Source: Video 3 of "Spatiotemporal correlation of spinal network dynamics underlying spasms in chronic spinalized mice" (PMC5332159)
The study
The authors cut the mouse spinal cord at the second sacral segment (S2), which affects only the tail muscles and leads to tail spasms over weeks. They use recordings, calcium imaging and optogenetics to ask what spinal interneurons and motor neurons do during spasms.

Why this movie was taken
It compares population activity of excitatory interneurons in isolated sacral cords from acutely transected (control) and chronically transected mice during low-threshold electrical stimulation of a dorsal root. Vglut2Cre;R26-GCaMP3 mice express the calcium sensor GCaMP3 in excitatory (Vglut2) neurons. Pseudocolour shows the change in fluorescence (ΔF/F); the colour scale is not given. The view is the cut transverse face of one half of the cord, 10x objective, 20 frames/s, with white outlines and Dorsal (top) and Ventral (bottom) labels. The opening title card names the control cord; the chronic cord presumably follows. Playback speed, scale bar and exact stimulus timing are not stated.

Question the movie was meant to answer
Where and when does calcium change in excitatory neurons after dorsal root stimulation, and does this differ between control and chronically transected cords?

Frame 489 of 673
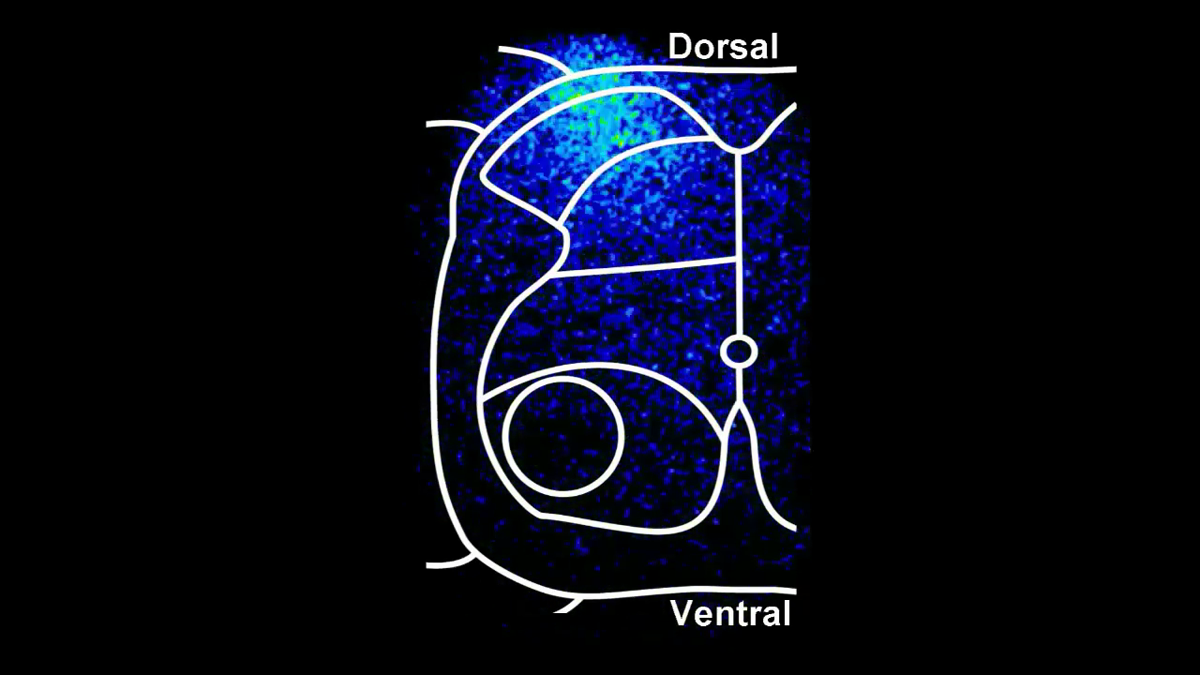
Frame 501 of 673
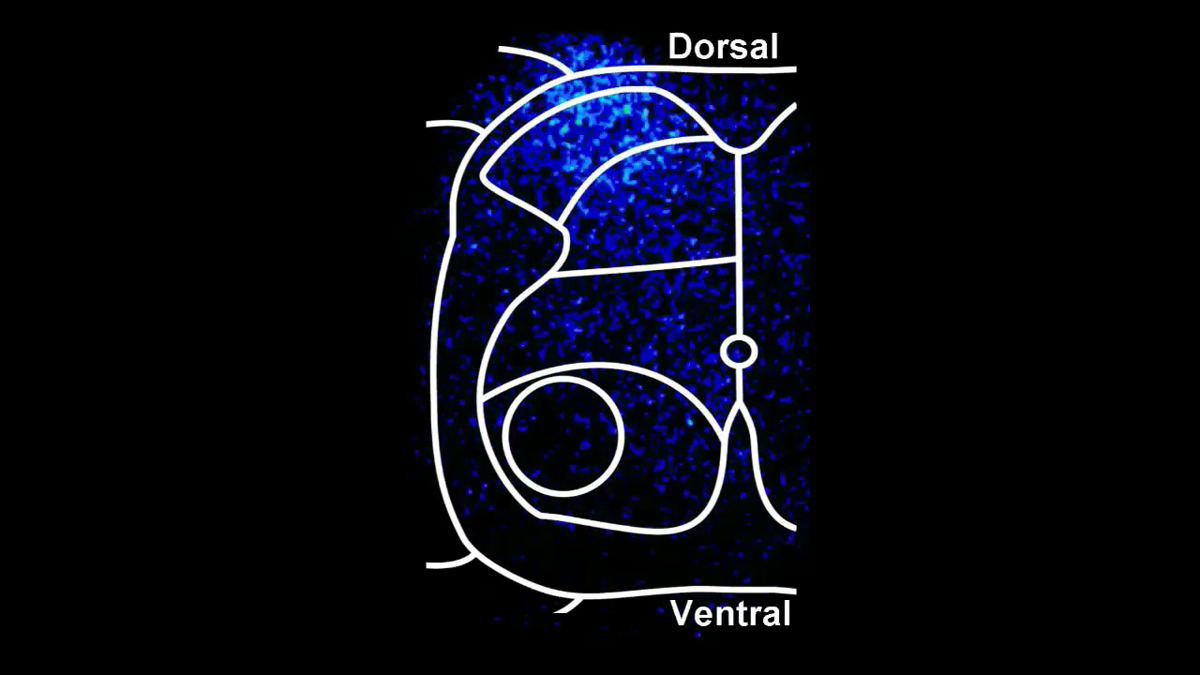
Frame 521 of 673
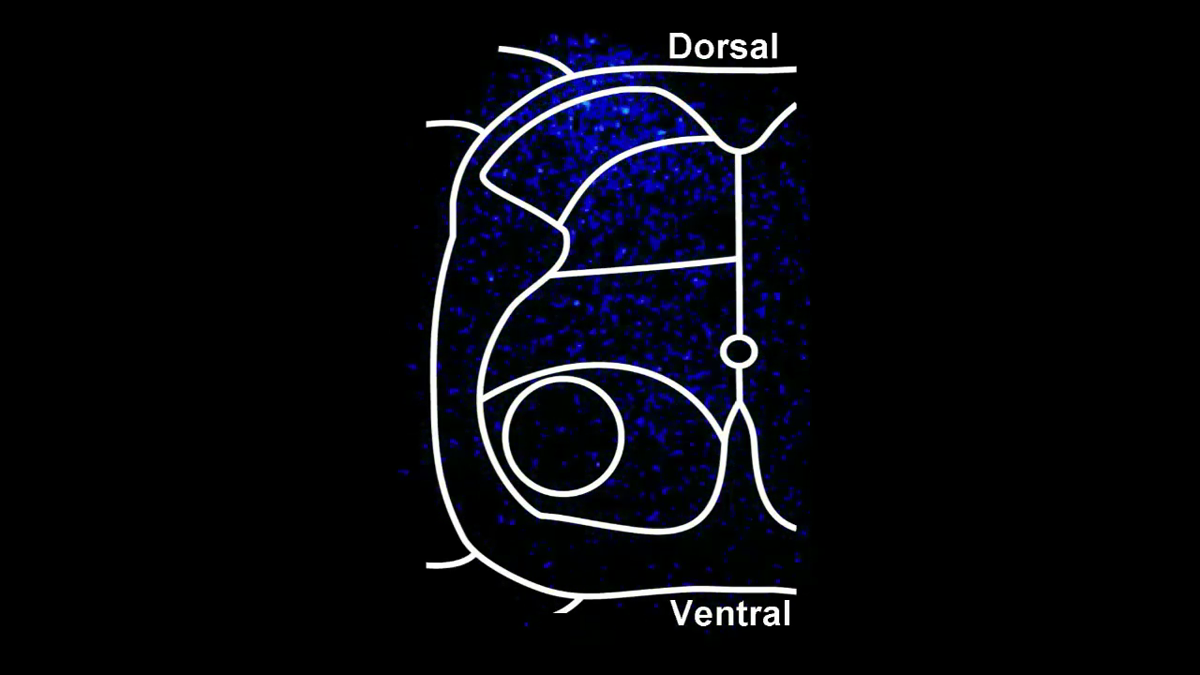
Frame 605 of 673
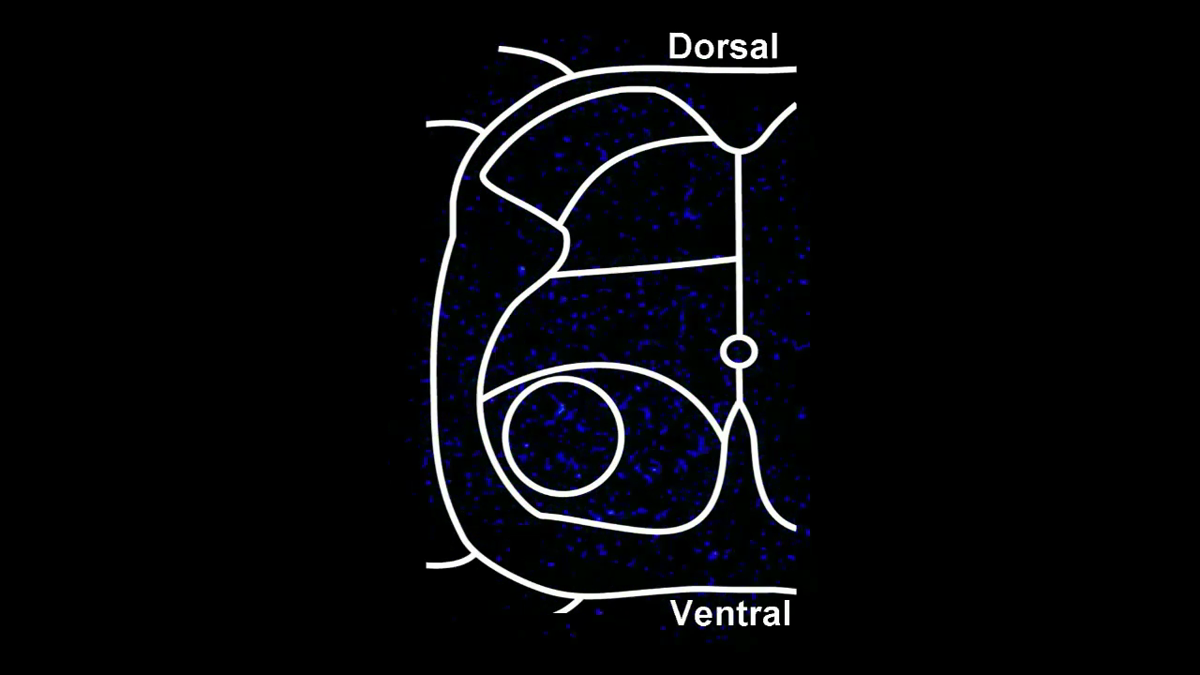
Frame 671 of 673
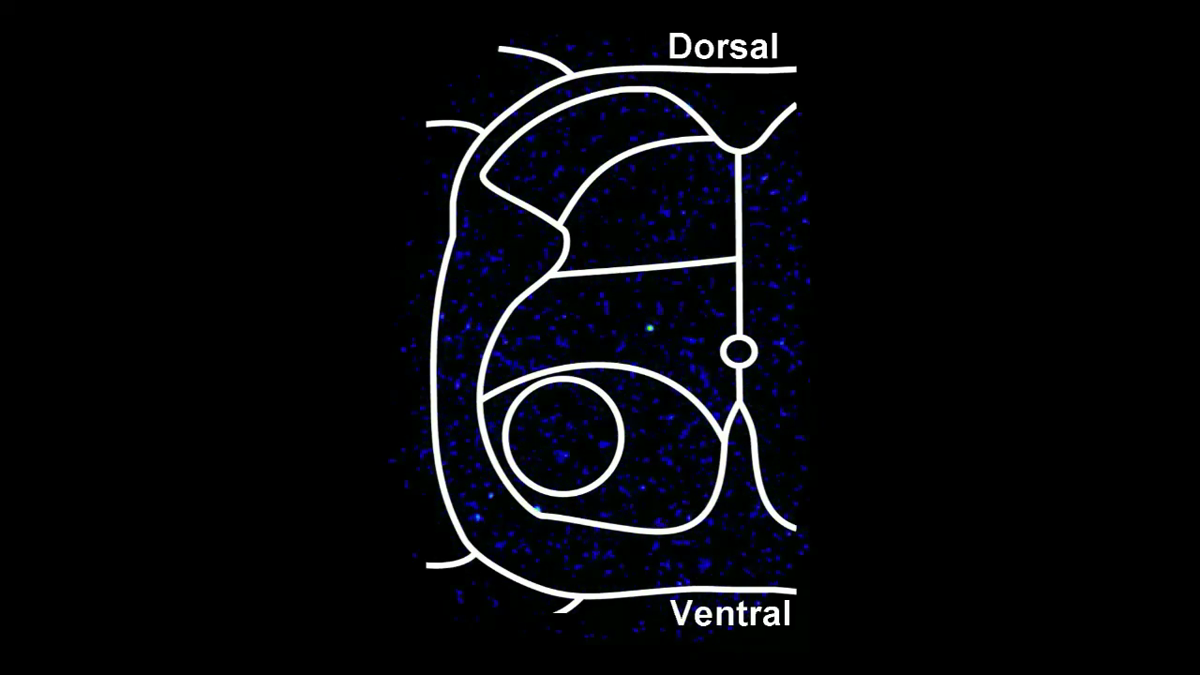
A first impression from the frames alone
Isolated late ventral burst after the dorsal response has ended. Frames: the ventral horn is quiet at 556 and 565. ΔF/F then appears abruptly in the ventrolateral motor nucleus, peaks at 569-571, is still clear at 575 and is mostly gone by 591-594. The dorsal horn is at background throughout and the intermediate zone brightens only slightly. The signal is too confined for scattered dorsal light or a global baseline shift. Inference: a ventral excitatory group, or Vglut2 terminals around motor neurons, fired without visible continuous relay from the dorsal horn. This could be very long-latency stimulus-evoked output, rebound, or a spontaneous spasm-like event. The control clip ends before an equivalent delay, so no control comparison exists.

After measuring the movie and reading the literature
Late motor-area flash is the reported spasm wave
Seconds after a low-strength sensory-root stimulus in one chronically injured mouse cord, a patch in the muscle-controlling region suddenly lights up once; it is real, and the paper already shows it as a late wave of excitatory activity that coincides with the motor discharge of a spasm.

What cannot be tested comes first. The movie holds one sweep of one chronic Vglut2 cord, with no unstimulated sweep, no motor root trace, no motor neuron marker and no raw fluorescence. It cannot show that the late burst was evoked, nor which cells carried it.

The burst itself is real: 1 of 1 in this clip. On the ventrolateral side of the circled nucleus the colour index is 0.005 at frame 563 and 0.121 at 571, and falls to half by 581. No other jump of this kind occurs from frame 427 to 671, and a tile map of the whole cord puts the largest rise there. The change is not a splice or a global brightening. Two parts of the description go too far. The dorsal horn had not returned to rest: it stood at 2.3 times its later level just before the burst, and Figure 4D shows the dorsal trace still decaying and small root bursts building. Nor is the signal strictly confined, since the medial ventral horn, intermediate zone and white matter rise weakly. 'No continuous relay' is therefore not shown.

The paper already reports the event. Its text describes a third wave in the deep ventral horn, matching ventral root activity, in 5 of 5 chronic animals. Figure 4D prints the same patch at 9 s with the ventral trace and root burst together. Figure 4C follows one acute cord for about 15 s without a late event, so a control comparison exists. Motor neurons in chronic cords show silent periods of roughly 1 to 9 s, which include this delay.

One measurement goes against a simple match. The group plot, Figure 4E, puts the third peak at about 3.8 s, some 1.4 s after the main peak, whereas the example takes about 4.8 s between peaks in Figure 4D and about 4.4 s in the movie under an assumed playback correction. The 5 of 5 thus supports the order of events, not this delay or this exact place. Some ventral cells in Figure 5B also peak early.

What remains is a caveat. The light is centred in lamina IX, where tail motor neurons lie, and some may carry the reporter, as the authors allow elsewhere. Reporter specificity and the absence of a bright motor pool speak against that. The nearest paper opened is the source itself, and almost nothing is left as new.

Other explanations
1. Much of the light comes from motor neurons of Vglut2 lineage: about 0.3, compatible with the main explanation; untested. For: focus in lamina IX, tail motor neurons lie in this region, match to motor output, authors' remark on early Vglut2 in some motor neurons. Against: 93% of reporter cells carry Vglut2 mRNA, no bright motor pool in the Fig 4B confocal image, medial spread.
2. Vglut2 axons or terminals around motor neurons: about 0.25, compatible; untested, no elements resolved.
3. Spontaneous spasm by coincidence: about 0.07. For: spontaneous spasms occur and the delay is later than the Fig 4E group. Against: 5 of 5 order stated; delay within the motor silent-period spread. Needs unstimulated sweeps, not available.
4. Movement, edit or display artefact: about 0.02. Against: confined patch, fast rise and slow decay, flat dorsal horn and outside-tissue signal, simultaneous root burst.
5. Light scattered from the dorsal horn: below 0.01; dorsal is flat while ventral rises about 20-fold. Scatter from the burst itself may explain the small white matter rise.

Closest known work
Nearest: PMC5332159 (opened; the source): same event, patch, timing and spasm interpretation. Left as new: only that the burst peaks on the ventrolateral side of lamina IX in 1 sweep, which is visible in its own Fig 4D. PMC5961933 (opened, keyword passages): protocol for the same preparation, refers to the source for calcium data. PMC8044857 (opened, keyword passages): long-lasting root reflexes of 500-4,000 ms in chronic sacral-injured mice, same late motor output; different stimulus and no calcium imaging in the passages read. PMC13557640 and PMC6180347: abstracts only, V3 excitatory cells, not this event.

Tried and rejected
Splice or repeated frames. Global contrast shift. A wave travelling from intermediate zone to nucleus: half-rise is 566.7 in the nucleus, 566.9 medially and 567.3 in the intermediate zone, below the two-frame sampling, so order is unresolved. A second ventral burst in the clip: none. Repeat in Video 4: different, broader wave. Literature searches gave no closer paper; they cover titles and abstracts only.

